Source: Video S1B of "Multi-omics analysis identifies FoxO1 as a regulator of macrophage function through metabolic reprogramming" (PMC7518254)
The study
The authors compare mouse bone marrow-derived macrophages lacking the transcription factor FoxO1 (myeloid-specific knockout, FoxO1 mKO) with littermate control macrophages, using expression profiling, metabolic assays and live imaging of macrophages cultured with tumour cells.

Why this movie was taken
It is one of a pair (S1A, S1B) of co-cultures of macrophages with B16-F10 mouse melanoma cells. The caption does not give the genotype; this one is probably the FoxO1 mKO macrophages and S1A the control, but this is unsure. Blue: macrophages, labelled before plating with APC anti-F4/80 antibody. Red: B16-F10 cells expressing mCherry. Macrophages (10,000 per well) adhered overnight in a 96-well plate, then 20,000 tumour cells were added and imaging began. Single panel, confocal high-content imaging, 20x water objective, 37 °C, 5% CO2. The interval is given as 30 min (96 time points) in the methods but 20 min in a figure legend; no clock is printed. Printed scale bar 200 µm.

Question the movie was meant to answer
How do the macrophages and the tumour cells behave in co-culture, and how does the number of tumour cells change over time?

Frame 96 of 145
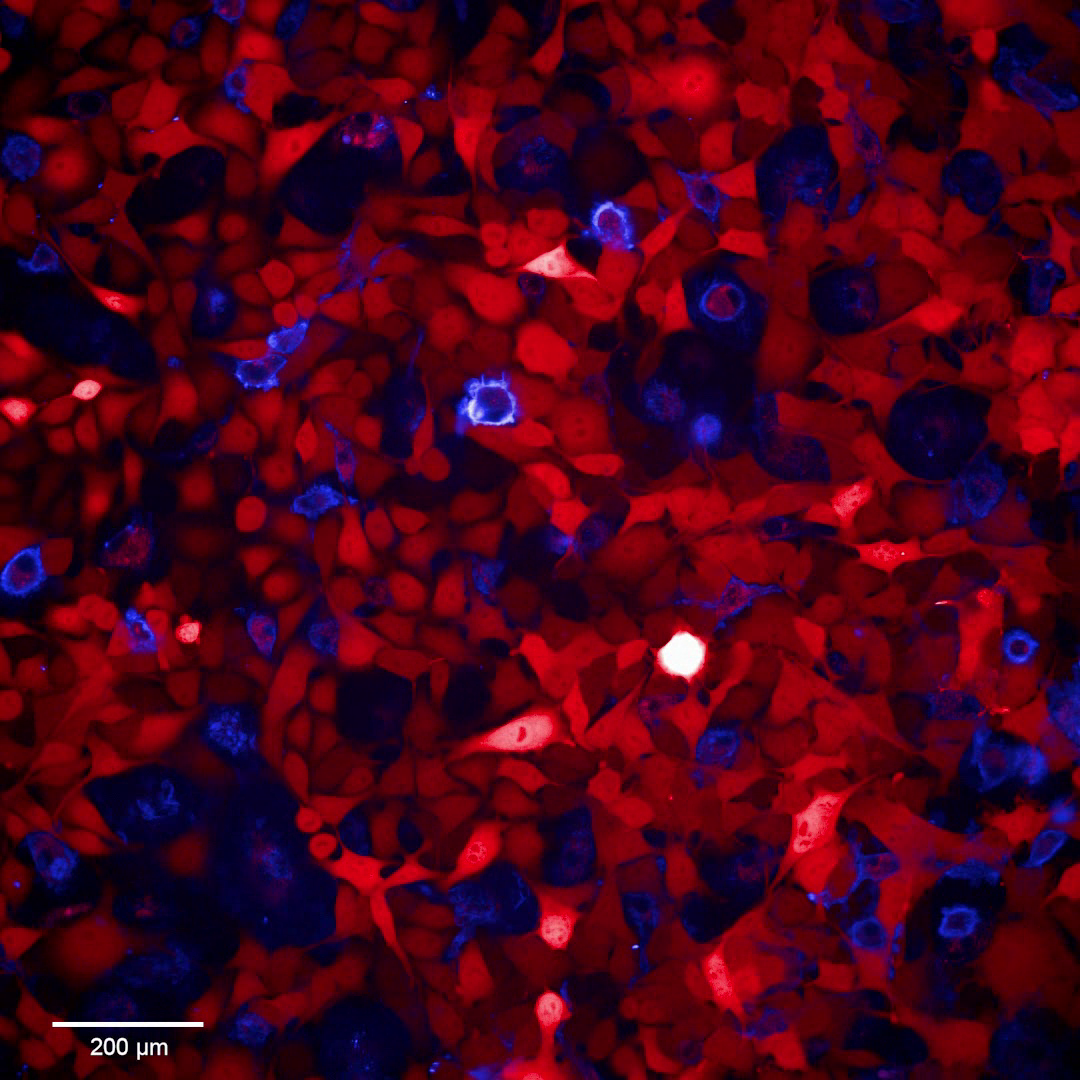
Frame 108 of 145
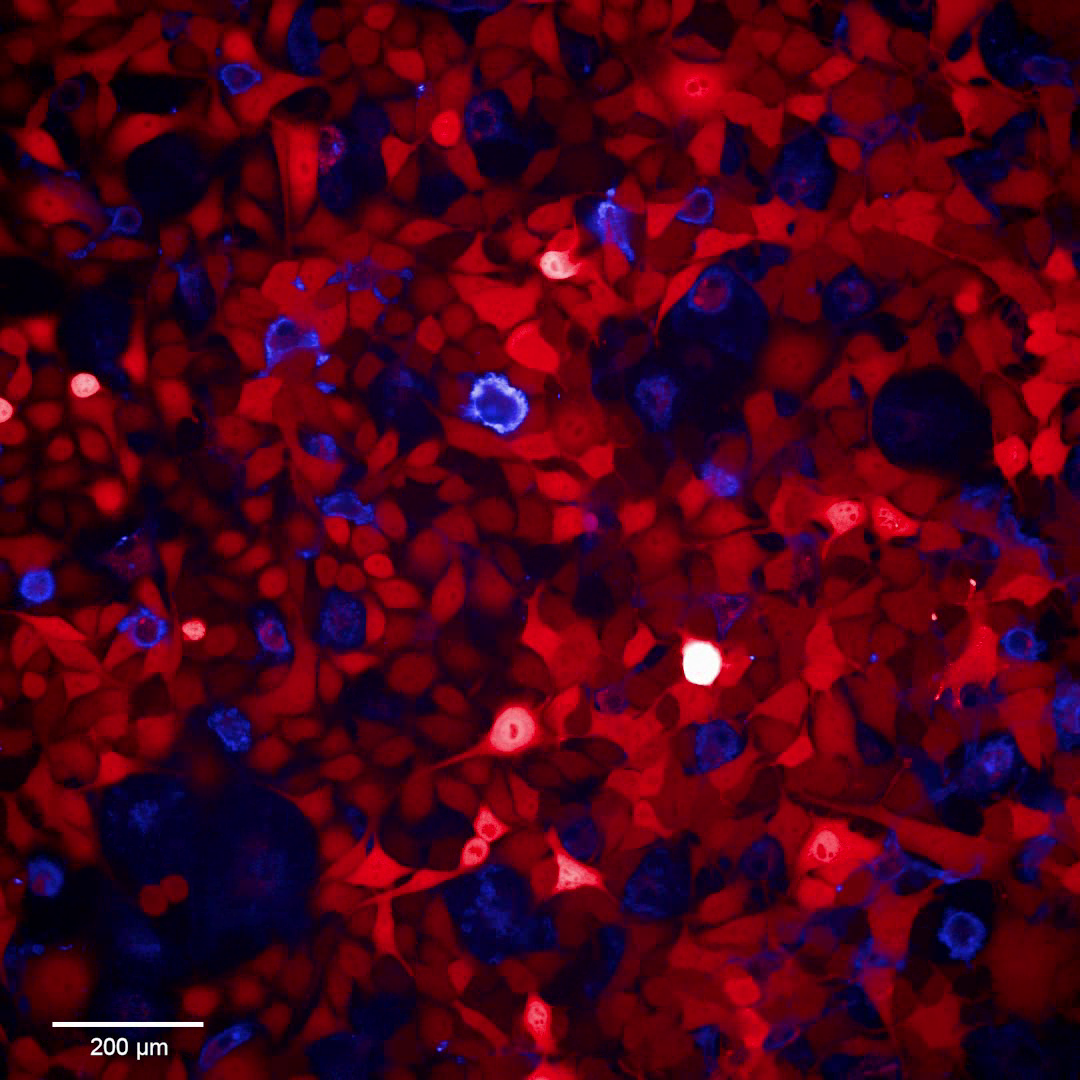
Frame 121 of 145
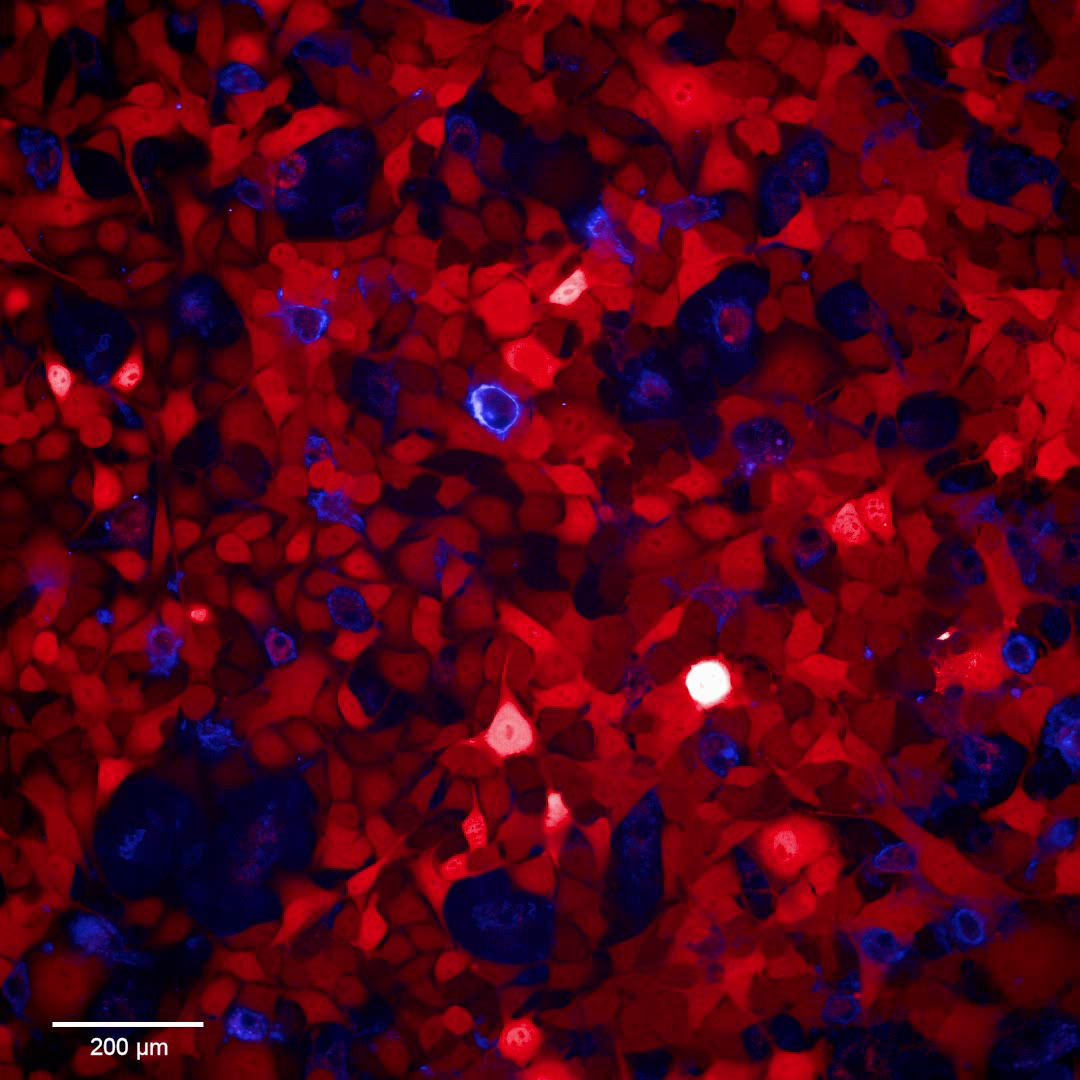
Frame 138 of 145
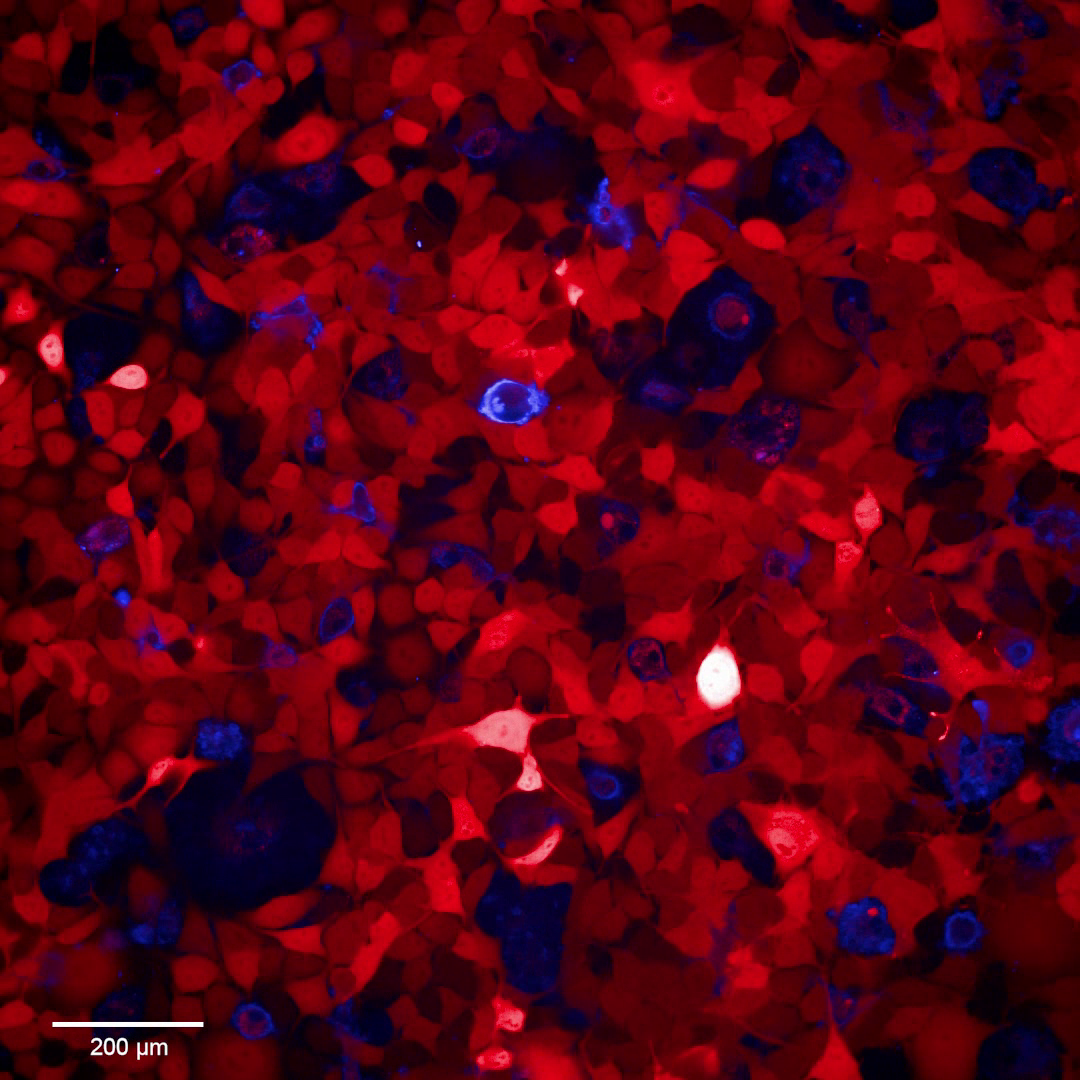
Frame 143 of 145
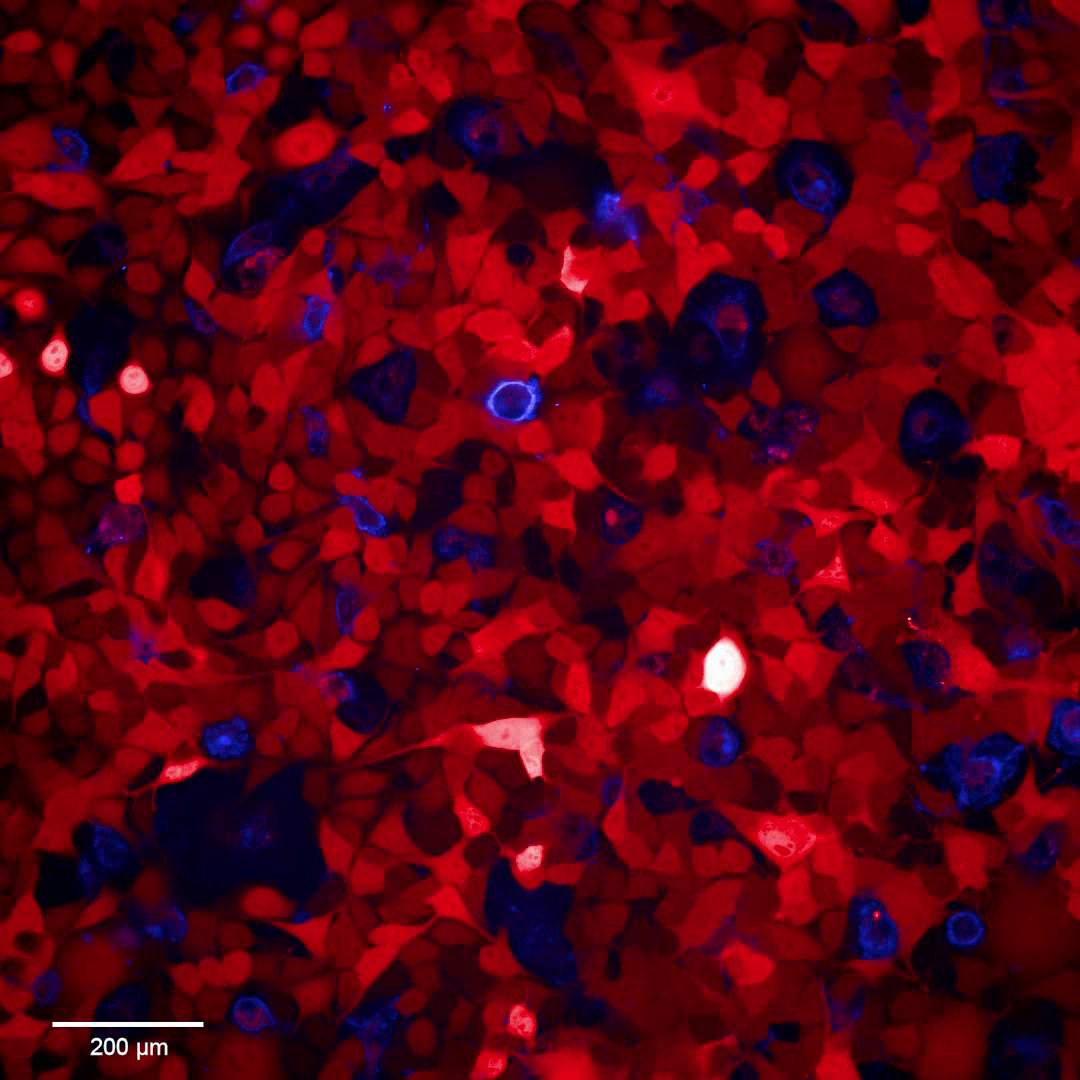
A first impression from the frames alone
A rounded mCherry-positive body first edged with F4/80 ends inside a neighbouring macrophage and persists. The body appears with mixed F4/80 and mCherry signal by about frame 102, loses much of its F4/80, and is then seen as a compact mCherry sphere inside a dark, F4/80-bordered macrophage through 143. Its early F4/80 rim raises the possibility that the meal was a dying macrophage already loaded with tumour material, so mCherry would pass between phagocytes. The sphere hardly shrinks over its last frames; acid-stable mCherry or slow phagosome maturation could explain that. A live cell enclosed in another cell is less likely but open.

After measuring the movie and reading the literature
One macrophage may swallow another holding red material
In one event, a labelled macrophage among melanoma cells balls up around a red core and comes to lie within a neighbouring macrophage's outline; its surface label then fades while the red core shrinks to a denser sphere that keeps its total red signal to the end of the movie.

Macrophages clear dead cells, including dead macrophages. In a co-culture with mCherry melanoma cells, the first reader saw an F4/80-edged red body end inside a macrophage and asked whether red material had passed between phagocytes. This report concerns one event; enclosure, death and the origin of the red could not be tested on this file.

The event itself is real. A macrophage bright for F4/80 is followed by eye from about frame 63 to 98, with red speckles but no solid red core. By frame 100 it is round: blue ring, darker moat, red core. Between 101 and 105 it moves into the outline of the macrophage on its right. From 113 one F4/80-dotted cell holds a red sphere, with a separate dark area from 130. A moat on every side is measured only at 113 and from 123.

The two labels then part. Core blue is 128 at frame 105, 61 at 111 and 45-50 later; summed local blue falls from 130,739 to 29,946 by 111, while the field's upper blue level is unchanged. The F4/80 was lost, hidden or moved out of plane; simple fusion would have spread it. The core shrinks from 378 to 156 px and brightens from 94 to 176, so summed red is similar at both ends, with scatter of 17,000-29,000 between. 'Hardly shrinks' is therefore wrong; the total red is what persists.

The best reading, about even odds, is uptake of a rounded, possibly dying macrophage by its neighbour. The chief rival is a fresh bite of tumour: the core appears within one interval, beside a bright tumour cell whose thin process disappears then. The tumour cell's area did not fall from 98 to 100, but it varies by more than the bite would remove, so this cannot decide. Two more results weaken the transfer idea. Red cores of this strength lie within the range of F4/80-ringed cells in the same frame, and an isolated one in S1A lost F4/80 slowly with no engulfing macrophage in view.

No second clear case was found, but the screen missed the target itself, so rarity is not shown. Nothing here speaks to FoxO1.

The figures and passages opened in the paper report tumour counts and direct uptake only. Macrophages taking up dead, loaded macrophages are filmed in infection work, and macrophages digesting apoptotic macrophages are described. I found no filmed tumour-protein hand-over in a limited search. It is at most a new example of a known behaviour.

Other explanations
1. L bites a melanoma process between frames 98 and 100, and the blue ring is L's own cup, later shared with R (25%). For: a thin process of the bright tumour cell lies beside L at 85-98 and is gone after 100-101; the core appears in one interval. Against: bright area 1365 px at 98 and 1356 at 100. That test has no power: the core's red equals only about 117 px of bright tumour cell (21,587 over a contrast of about 184, computed from a check with a tumour brightness of about 220 assumed by eye), while the same area reads 1282 px (two parts) at 95, 1119 at 96 and 1257 at 105. 
2. Fusion of L and R (10%). For: one cell remains. Against: summed F4/80 falls about fourfold, unless membrane was internalised or left the plane. 
3. Overlap, body above or below R, or L leaving the plane (10%). For: one plane; incomplete moat to 121. Against: moat on all 48 angles from 123 and joint movement with R. 
4. Live cell-in-cell (2%): no division or own movement seen; it shrinks. 
5. R's nucleus (2%): a separate dark round area lies beside the body.

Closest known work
Nearest opened: PMC5319838 (passages). Time-lapse of human macrophages; dead infected macrophages are internalised by others, passing on cargo. Same: a second macrophage takes up a loaded dead one, filmed. Differs: live bacteria, no tumour. Left as new: at most one possible example with melanoma mCherry and separate fates of F4/80 and red. 
PMC4931060 (passages opened): apoptotic macrophages are engulfed by macrophages and phagosomes gain Rab5 then LAMP1. Differs: prepared dead cells, no tumour label. 
PMC9384993 (passages opened): B16-F10 lines with mCherry and other proteins trace uptake into tumour immune cells. Differs: no filmed macrophage-to-macrophage transfer. 
Abstract only: PMC6746390, conidia shuttled from neutrophils to macrophages; PMC3931630, mCherry tags in lysosomes; PMC6947386, clearance of apoptotic lipid-filled macrophages.

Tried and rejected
Repeated frames are real (about 82 distinct images of 145), so timings use distinct images. Bleaching/focus of the whole field: blue percentile flat across the drop. First size measure leaked into a touching tumour cell and was replaced by an angle-bounded one. Body as R's nucleus: rejected. Red-core search: first version gave no output; the faster one recovers the target as an 18-image track at 113-143 but also picks tumour cells, so its counts are not rates. F4/80-loss screen missed the target, so it is no evidence of absence. Tumour-cell area test: too noisy to exclude a bite. S1A (357,487) looked like F4/80 loss but was a macrophage moving off a tumour cell. No genotype comparison attempted.

